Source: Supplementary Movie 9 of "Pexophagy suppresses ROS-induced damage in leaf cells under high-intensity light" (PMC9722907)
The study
The authors use Arabidopsis thaliana lines with fluorescent markers, including autophagy-deficient mutants, to study how leaf cells handle peroxisomes under different light intensities. ATG18a is an autophagy protein with a binding motif for the membrane lipid PtdIns3P.

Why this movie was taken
It is one of two movies (8 and 9) from photobleaching (FRAP) experiments on ATG18a-GFP in the atg2(p1) and atg7(p4) mutants. By the order in the text this one is probably atg7(p4), but its own legend was not available, so the genotype is not certain. Green is ATG18a-GFP; magenta is most likely RFP-PTS1, the peroxisome marker used in these lines. It is a single-panel confocal view. A 488 nm laser was used to bleach GFP, and the methods give one image per second. The printed clock runs from 00:00 to 00:59, read here as minutes:seconds. The moment and exact area of bleaching are not stated. A scale bar is drawn, but its length is not given.

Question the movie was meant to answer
How does the ATG18a-GFP signal behave over time in a photobleaching experiment?

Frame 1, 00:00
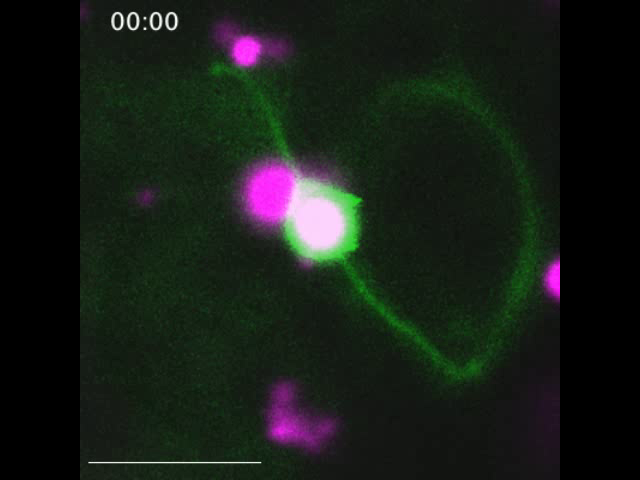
ATG18a-GFP has gathered densely around one peroxisome in this leaf cell and largely ignored the one pressed against it: the first carries a thick, nearly saturated coat of GFP around its presumed RFP-PTS1-filled matrix, while its neighbour and the others in view show only the matrix marker. Selection is therefore made per organelle. Signal over the matrix probably comes from coat above and below the focal plane, since ATG18a should sit on the outside of the membrane.

In pexophagy, a phagophore normally grows around a damaged peroxisome and delivers it to the vacuole. ATG18a binds PtdIns3P and works with ATG2, which feeds lipid into that membrane; ATG7 drives attachment of ATG8 to lipid. If this is atg7, as is likely, the targeted peroxisome would be marked but not finished off, leaving the coat stalled.

Weak GFP also fills thin strands and a rim around a dark oval, probably cytosol squeezed between the vacuole and a chloroplast. This dilute pool could resupply the coat. Bleaching asks whether it does: rapid recovery would mean bound ATG18a exchanges with free protein, whereas little recovery would mean stable retention. The intense coat suggests that bleaching has not yet happened, so this is probably the starting state.

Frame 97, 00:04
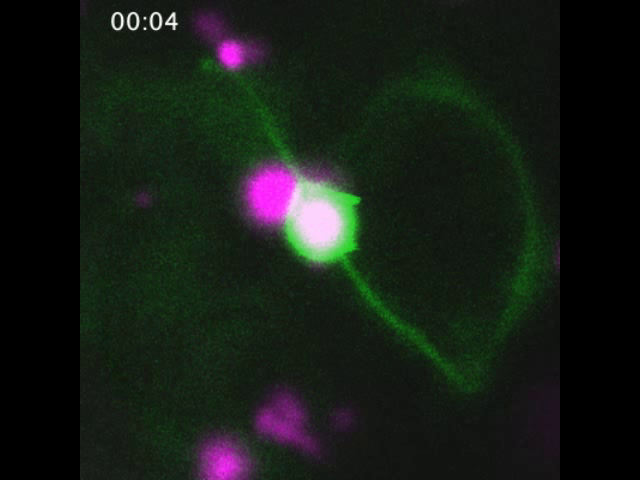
The coated peroxisome and its uncoated partner stay put while other peroxisomes keep moving. Over four seconds the pair barely shifts, whereas one peroxisome near the lower cluster arrives as a faint blur and then sharpens, another beyond the dark oval slips almost out of view, and the lower cluster changes shape. In leaf cells such runs usually depend on myosin and actin, so transport is probably still working here and the pair is held locally, perhaps wedged or tethered beside the presumed chloroplast. Because the uncoated partner is equally still, the ATG18a coat alone need not explain the arrest.

ATG18a-GFP keeps the same bright, thick coat and does not spread onto the touching neighbour, and the newcomer carries none. That supports binding to sites specific to one organelle, although near-saturation would hide modest turnover. The thin cytosolic strands flex and blur slightly, as cytosol at the vacuole's edge would. No bleaching is visible yet, so exchange remains untested.

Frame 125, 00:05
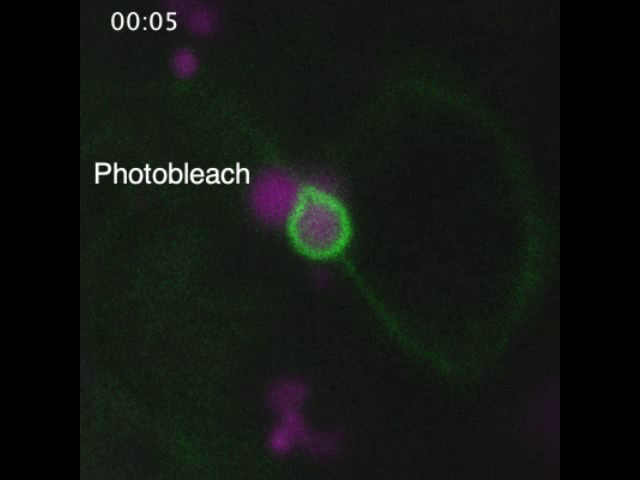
The bleach strikes now: the movie itself prints "Photobleach" at 00:05, and ATG18a-GFP on the targeted peroxisome falls sharply within one second while still outlining it as a continuous ring. The loss is not confined to that organelle. Cytosolic GFP in the strand drops to about a third of its earlier level, and RFP-PTS1 loses well over half of its signal in the uncoated neighbour and in a small peroxisome at the strand's far end, so most or all of this field was probably bleached. The dark background level does not change, although a change in imaging settings cannot yet be excluded. A wide bleach matters because it also removes fluorescent ATG18a from the nearby cytosol, the pool expected to resupply the coat.

With saturation gone, ATG18a-GFP clearly lines the organelle's surface while the matrix inside is mostly marker, so the earlier coat looked thicker, and its overlap with the matrix stronger, than they really are. The ring draws to a point beside the uncoated neighbour, where the GFP layer looks broader; this may be a membrane fold or stalled phagophore edge, or simply peroxisome shape.

The pair stays in place across the bleach, while the lower cluster and a small peroxisome have moved. This ring is the baseline for recovery.

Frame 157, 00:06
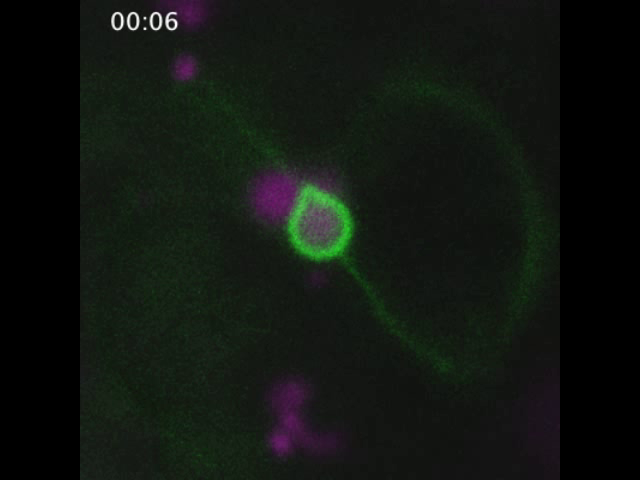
ATG18a-GFP signal is starting to return to the targeted peroxisome. Within about one second of the bleach its ring is brighter and more even, while the RFP-PTS1 matrix and the uncoated neighbour do not brighten, so a general rise in detection is unlikely. The gain is modest and appears all round the ring rather than spreading from one edge, which fits free ATG18a binding from the surrounding cytosol better than bound protein sliding along the membrane.

Cytosolic GFP rises slightly too, most clearly in the strand leading to the pair, as expected if unbleached protein is diffusing in. But one second is very early: GFP molecules recovering from a reversible dark state could brighten coat and cytosol together, and a slight focus shift could contribute. Only a continued rise would establish exchange.

The pointed end persists, so it is a stable feature of this coat, and the neighbour still recruits no visible ATG18a.

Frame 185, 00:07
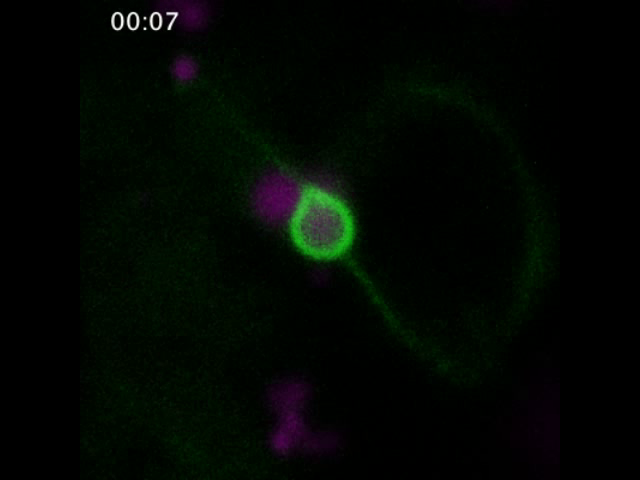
ATG18a-GFP keeps returning to the targeted peroxisome, so the rise seen at 00:06 was the start of a trend. The dark background drops by the same amount across the whole field, even where there is no cell structure, which is a display shift; allowing for it, the coat has gained again on most of its circumference and its centre is about a tenth brighter. RFP-PTS1 in the touching neighbour does not rise, so detection has not simply improved. No local gap fills first and no front spreads along the membrane, as expected if free ATG18a binds all over the surface.

Cytosolic ATG18a-GFP in the strands next to the coat has also gained a little since the bleach, so a fluorescent free pool lies within reach. GFP recovering from a reversible dark state could still contribute this early.

The coated peroxisome, its uncoated partner and the adjoining part of the strand shift very slightly together, while the small peroxisome at the far end of the other strand hardly moves. This fits local physical coupling, probably through the shared cytoplasm, but the shift is too small to prove a tether.

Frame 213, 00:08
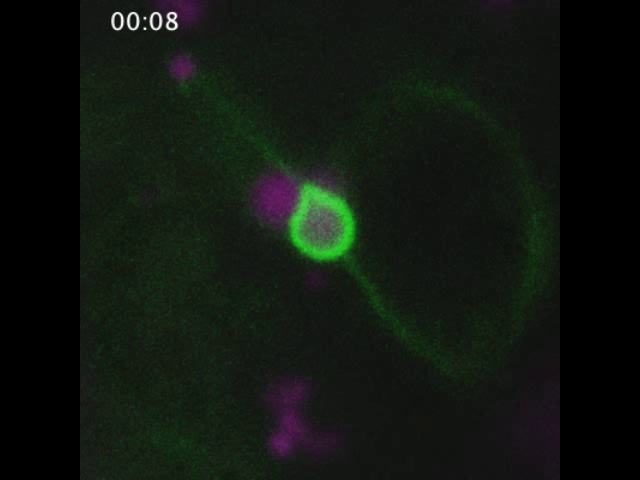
ATG18a-GFP has now risen for three seconds running on the targeted peroxisome, which makes replenishment of the coat more likely than a chance fluctuation. Over this second the ring brightens again at almost every point and its centre gains roughly an eighth. RFP-PTS1 in the uncoated neighbour stays level once the returning background is allowed for, so this is specific to GFP. Since the bleach the coat has gained about two-thirds, whereas cytosolic ATG18a-GFP in the strand has gained only about a quarter. Recovery of GFP from a reversible dark state would be expected to raise both by a similar factor, so the excess probably reflects free ATG18a binding to the membrane.

The coat keeps its pointed end, wedged between the uncoated neighbour and a fainter RFP-PTS1 patch. That patch is probably a third peroxisome mostly out of focus; if so, ATG18a is concentrated on one member of a small cluster. The cluster stays put while the small peroxisome at the far end of the strand shifts slightly, consistent with local holding.

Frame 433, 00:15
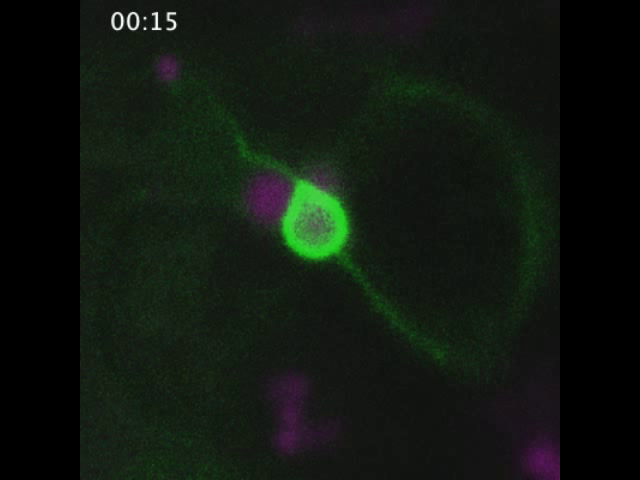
ATG18a-GFP goes on accumulating on the targeted peroxisome, but more slowly than just after the bleach. Over seven seconds its centre, which is not saturated, gains about another third and the coat covers slightly more area, while RFP-PTS1 in the touching neighbour fades and the background stays level. The gain comes all round the ring, with no advancing front, which suggests free ATG18a binding PtdIns3P sites across the membrane; the apparent thickening is probably near-saturated signal rather than new membrane. The neighbour recruits none.

Cytosolic ATG18a-GFP in the strand levels off by about 00:10 at roughly half its pre-bleach value, probably because fluorescent protein from beyond the bleached field has mixed in. The coat keeps rising after that, so it is not merely following a shared GFP dark-state recovery, which in cells can mimic exchange over seconds (PMC4169462).

The strand, nearly straight at 00:08, bends progressively and is kinked beside the pair by 00:15, probably as the vacuole edge and streaming cytoplasm shift. The pair drifts slightly together, while another peroxisome moves into view beyond the dark oval, so transport continues around the held pair.

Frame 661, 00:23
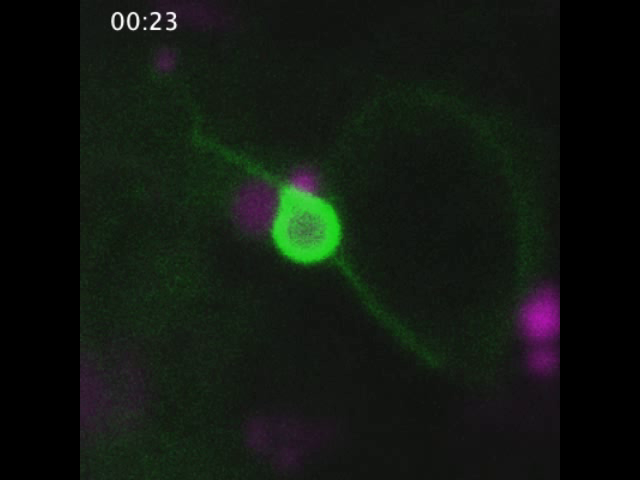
The targeted peroxisome is still gaining ATG18a-GFP, though slowly: its rim is near saturation, but its unsaturated centre brightens by about another fifth over these eight seconds. Cytosolic GFP in the strand does not rise with it, so the coat is accumulating protein rather than tracking the free pool.

A third peroxisome beside it comes into clear view as the cluster swings. It was only a faint RFP-PTS1 haze until 00:19. At 00:20 the uncoated neighbour turns by about 30 degrees around the coat, the haze disappears, and a sharp peroxisome sits in the angle between coat, neighbour and strand; by 00:21 the neighbour has turned about halfway back and the third peroxisome lies over the coat's shoulder again. It is probably the same organelle, brought into the plane by this rocking. It gains no visible coat, so even direct contact does not spread ATG18a, which favours a signal confined to one organelle's membrane.

The coat's tip flattens during the swing and then sharpens again by 00:23, so it is less fixed than I suggested at 00:06 and is probably shaped partly by neighbours or the tugging strand.

Elsewhere, two peroxisomes travel along the outer side of the dark oval while the lower cluster blurs away, so transport remains active.

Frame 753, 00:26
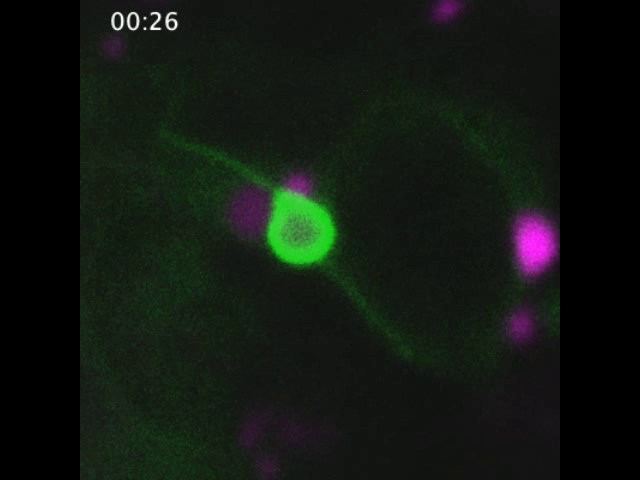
Peroxisomes without an ATG18a coat are still being carried through the cytoplasm, each on its own course, while the coated one remains held. Along the far side of the dark oval, the larger peroxisome follows the cytosolic rim, slowing as it goes. Its smaller companion catches up almost to contact at 00:25, then drops back by 00:26 as the larger continues. Bulk flow alone would be expected to carry close neighbours together, so this start-stop reversal fits intermittent myosin pulling on actin, though actin is not labelled. The larger one's rising RFP-PTS1 signal probably means it is entering the focal plane, not importing protein; it gathers no visible ATG18a.

The coat's rim is too close to saturation to report change, and its centre edges up by an amount close to the frame-to-frame scatter. Accumulation has slowed, but a plateau is not yet shown. The coated peroxisome and both neighbours drift slightly together as the strands shift. The strand on the far side of the coat now curves into the rim, supporting one continuous layer of cytosol around the oval.

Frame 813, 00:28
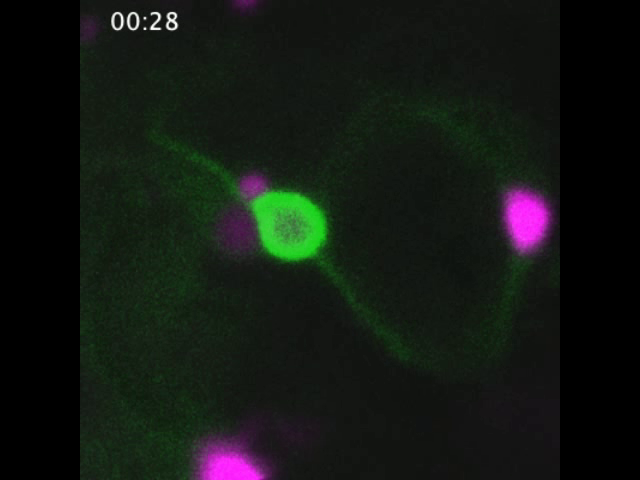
The cytoplasm is now turning the held cluster, so the coated peroxisome is kept in place but not rigidly anchored. Its ATG18a-GFP tip swings toward the uncoated neighbour, which shifts the same way around the coat as the attached strand bends. The small third peroxisome moves farther, sliding past the tip while staying close. Drag from moving cytosol or a pull through the strand probably causes this; a fixed tether on each organelle would not easily allow it. The tip keeps its link to the strand, so it is probably drawn out there rather than pressed into shape by the third peroxisome.

Around the oval, the large uncoated peroxisome advances along the rim. Its companion nearly touches it again at 00:27 and is gone from view by 00:28, probably out of plane; fusion cannot be inferred. At 00:27 a patch of ATG18a-GFP lies against the companion's outer side and partly over it. It is only slightly brighter than the rim and far weaker than the coat, and it has gone a second later, so it is more likely passing cytosol than recruitment. Another bright peroxisome appears abruptly beyond the cluster, also uncoated.

The coat shows no measurable gain or loss over these two seconds. Brief contact and sliding still transfer no visible ATG18a to the cluster's other members.

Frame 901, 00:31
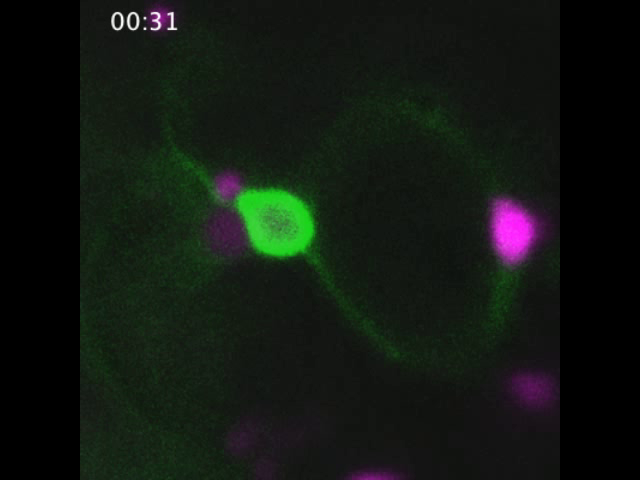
The cytoplasm now carries the coated cluster and the layer around the oval sideways together, so the coated peroxisome is held within this local assembly rather than fixed in the cell. The cluster and the large rim peroxisome shift sideways by a similar distance. The rim peroxisome also slips back along the rim by about as much again, reversing part of its earlier advance, so their paths are only partly shared. Shifting cytoplasm or vacuole probably moves them; slight sample drift could contribute to the shared part.

The third peroxisome travels about twice as far as the coat, edging outward beside the strand, which steepens as its kink comes closer. The ATG18a-lined tip lengthens toward it, consistent with a pull on a deformable organelle. A faint RFP-PTS1 haze beside the rim peroxisome may be its companion below focus, weakly arguing against fusion.

Uncoated peroxisomes elsewhere move faster: the bright one beyond the cluster is gone within a second, and another enters outside the rim by 00:31. The coat's rim stays near saturation, while its centre is slightly brighter than at 00:28, suggesting that ATG18a is still being added slowly.

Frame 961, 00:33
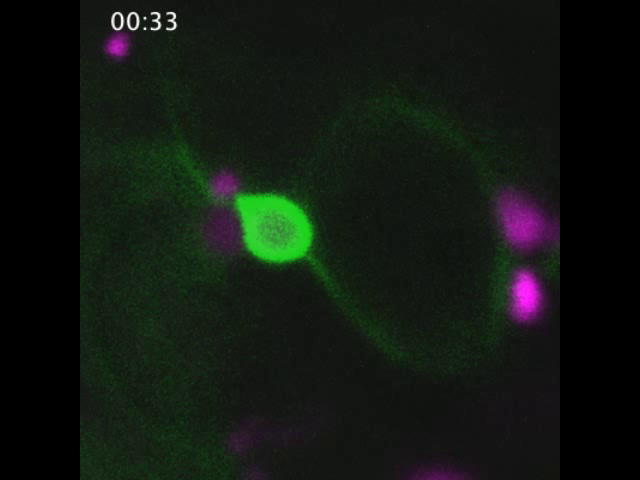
Individual peroxisomes are being hauled at their own pace past the held, ATG18a-coated one. The uncoated peroxisome that appeared outside the rim at 00:31 runs up along it toward the large rim peroxisome, covering about twice the distance in its first second as in its second. It stays separate, and its long axis turns to lie along the rim, as if it were following a track or squeezed in thin cytoplasm. Another, beyond the far strand, speeds up over the same two seconds. Such opposite changes in pace fit independent myosin-driven runs better than bulk streaming.

The large rim peroxisome dims and blurs while the newcomer sharpens beside it, so it is probably leaving focus rather than losing RFP-PTS1. It edges outward while the coated cluster shifts slightly the opposite way along the rim, so their shared drift at 00:31 was temporary.

ATG18a-GFP stays near saturation around its one organelle and fluctuates over the centre without a clear step, and the newcomer carries no visible coat.

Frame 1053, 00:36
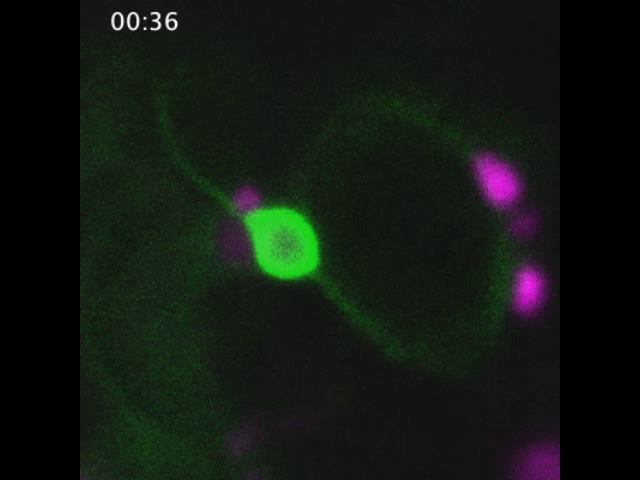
Uncoated peroxisomes at the rim now reverse and restart independently, so their transport is intermittent rather than a steady one-way flow. The newcomer backs away from the rim and dims by 00:34, returns to it at 00:35, then moves back up and sharpens by 00:36, with little net progress, assuming it is the same organelle throughout. The large peroxisome barely moves at first, then makes most of its advance along the rim in the last second. Its RFP-PTS1 signal recovers as it sharpens, supporting a focus change rather than marker loss. A faint peroxisome now lies just behind it, probably the missing companion, which further weakens fusion.

Cytosolic ATG18a-GFP briefly widens into a wedge between the separated peroxisomes, then thins as they shift, suggesting that cytosol fills the space around them.

The third peroxisome moves back toward the coated one, whose tip becomes blunter as the cluster drifts. This is consistent with a relaxed pull. The coat shows no measurable gain or loss.

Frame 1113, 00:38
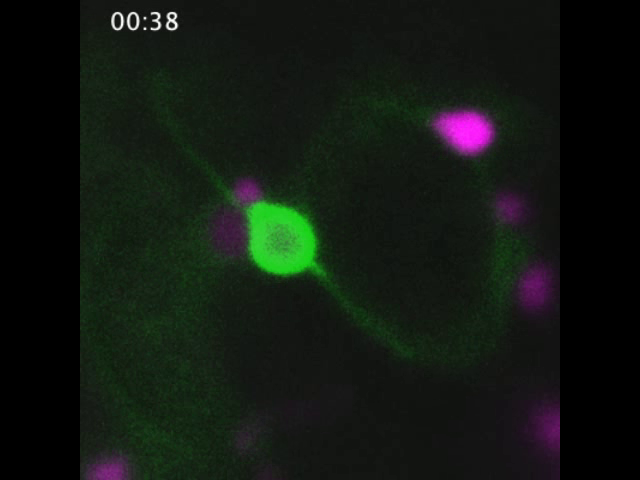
The large uncoated peroxisome is now making a sustained, accelerating run along the cytosolic rim, probably pulled by myosin on actin that follows the vacuole-facing layer. It covers more ground in the second second than the first, and its tapered leading end turns with the rim's curve, suggesting that it is pulled from the front or squeezed by thin cytoplasm. Its faint companion follows more slowly, so the gap widens; the two clearly separate, which is strong evidence against fusion. The peroxisome behind them moves up briefly, then slips back and dims, probably out of focus. Three neighbours at three paces again argue against simple bulk flow.

Cytosolic ATG18a-GFP broadens in the space beside the trailing two, as cytosol filling that gap would.

The strand at the coated peroxisome's tip straightens, while the opposite end draws into a short spur joining the other strand, consistent with tension across the held cluster. The coat remains near saturation, and none of the moving peroxisomes acquires visible ATG18a.

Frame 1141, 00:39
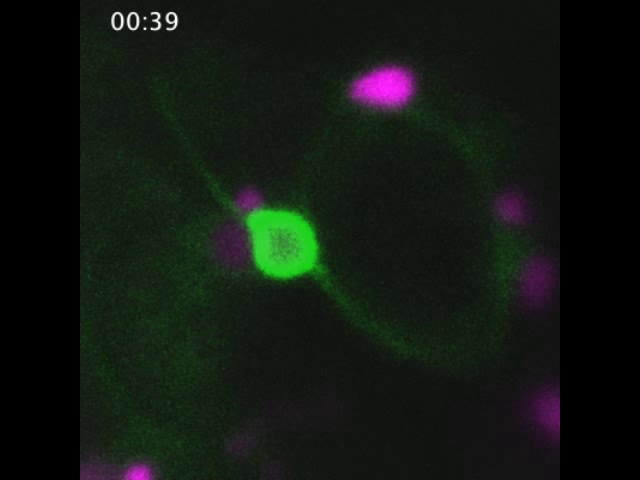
The large uncoated peroxisome continues its run along the rim, covering about one and a half of its own lengths in this second. Its tapered end still leads and has swung round with the curve, while its companion stays put and the peroxisome behind barely moves and dims. Pulling from the front by myosin on actin remains the likeliest cause, since bulk flow should have carried the companion too. Cytosolic ATG18a-GFP now traces the rim where the peroxisome had been, so the thin layer persists after its passage. The organelle seems to bulge from the layer's outer side, away from the oval.

The coated cluster shifts slightly back together. The strand at the coat's tip bends again and the opposite spur broadens and shortens, so the tension suggested at 00:38 was at most brief. The coated organelle becomes squarer, as a deformable body would under changing pulls. ATG18a-GFP stays near saturation, adding nothing new on exchange.

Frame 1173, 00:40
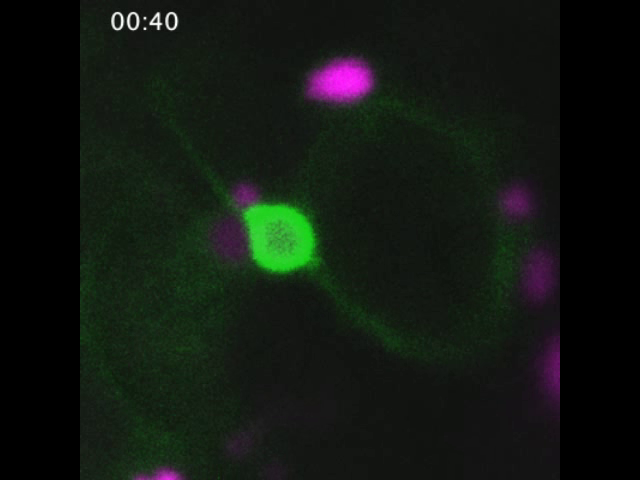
The large uncoated peroxisome keeps running but slows, covering about two-thirds of its own length this second against roughly one and a half in the last. It now heads straight on instead of turning with the faint rim of cytosolic ATG18a-GFP that curves back toward the coated cluster. Its tapered end still leads, so a pull by myosin remains likely, but the actin track probably branches away from the oval here; the rim-following path I proposed at 00:38 holds only for the earlier stretch.

The coated peroxisome, its two neighbours and the two peroxisomes left behind on the far rim all shift slightly the same way. A faint peroxisome below the oval barely moves, so a local shift of cytoplasm or vacuole explains this better than drift of the whole sample. Held organelles thus ride the cytoplasm while the runner moves through it. The ATG18a coat stays near saturation at its rim and confined to one organelle. Over its unsaturated centre, GFP now stands roughly half as high again as at 00:15, so slow accumulation went on well after the rim stopped reporting it.

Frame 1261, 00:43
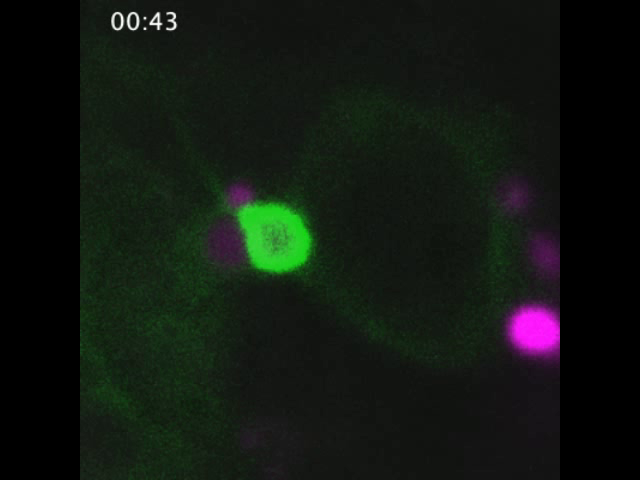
The uncoated runner sets off again and leaves the imaged region, so its slowing at 00:40 was a pause in an intermittent run rather than the end of it. It covers about 1.3 of its own lengths by 00:41 and less by 00:42, and is out of view by 00:43. Its tapered front rounds up as it goes. This is consistent with a pull being released on a deformable organelle, or with escape from thin cytoplasm, although tilt or focus could also round it.

On the oval's far side, another uncoated peroxisome moves in along the rim, mostly in the last second, and its RFP-PTS1 brightens, probably as it enters focus. The nearer of the two dim peroxisomes ahead moves on in that same second while its companion barely shifts, again as individual transport would predict.

The coated peroxisome and both neighbours shift slightly together, still in contact. ATG18a-GFP in the strands and rim fades, but the coat does not visibly follow. Focus shift or bleaching could dim the strands, and near-saturation could hide a small loss from the coat, so this does not establish stable binding.

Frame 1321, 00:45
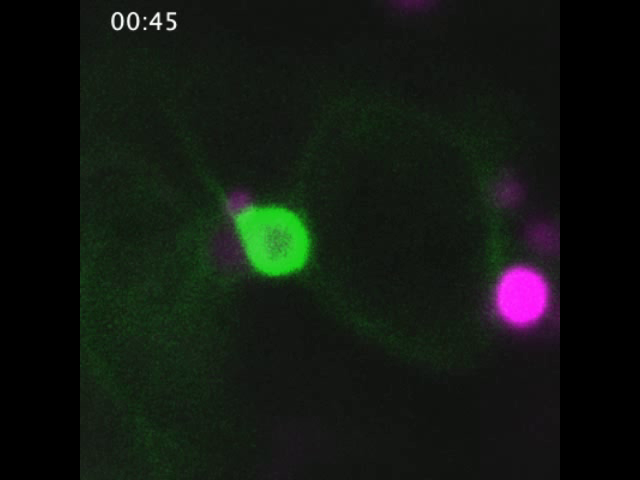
The large uncoated peroxisome entering along the far side of the oval slows abruptly: it covers roughly half its own diameter by 00:44 and less than a fifth by 00:45. It rounds up, then lengthens slightly along the rim, so thin cytoplasm may be moulding it. The nearer dim peroxisome ahead also advances mainly in the first second, while its companion hardly moves. The matched timing suggests local cytoplasmic flow or pushing in addition to separate myosin runs, a mix I underplayed at 00:43. Cytosolic ATG18a-GFP fills a wedge between them, then narrows into a sharper layer.

The strand at the coated peroxisome's tip looks crisper but does not regain its brightness. The rim beside the peroxisomes does brighten, and the broad sheet of cytosol on the cluster's other side is no dimmer, so the fading at 00:43 is local and better explained by focus or a thinning strand than by bleaching. The coat's tip draws out and overlaps the edge of the third peroxisome. Only that edge shows GFP, so stacking in depth is likelier than ATG18a recruitment. The uncoated neighbour dims, probably leaving focus. The coat shows no clear gain or loss.

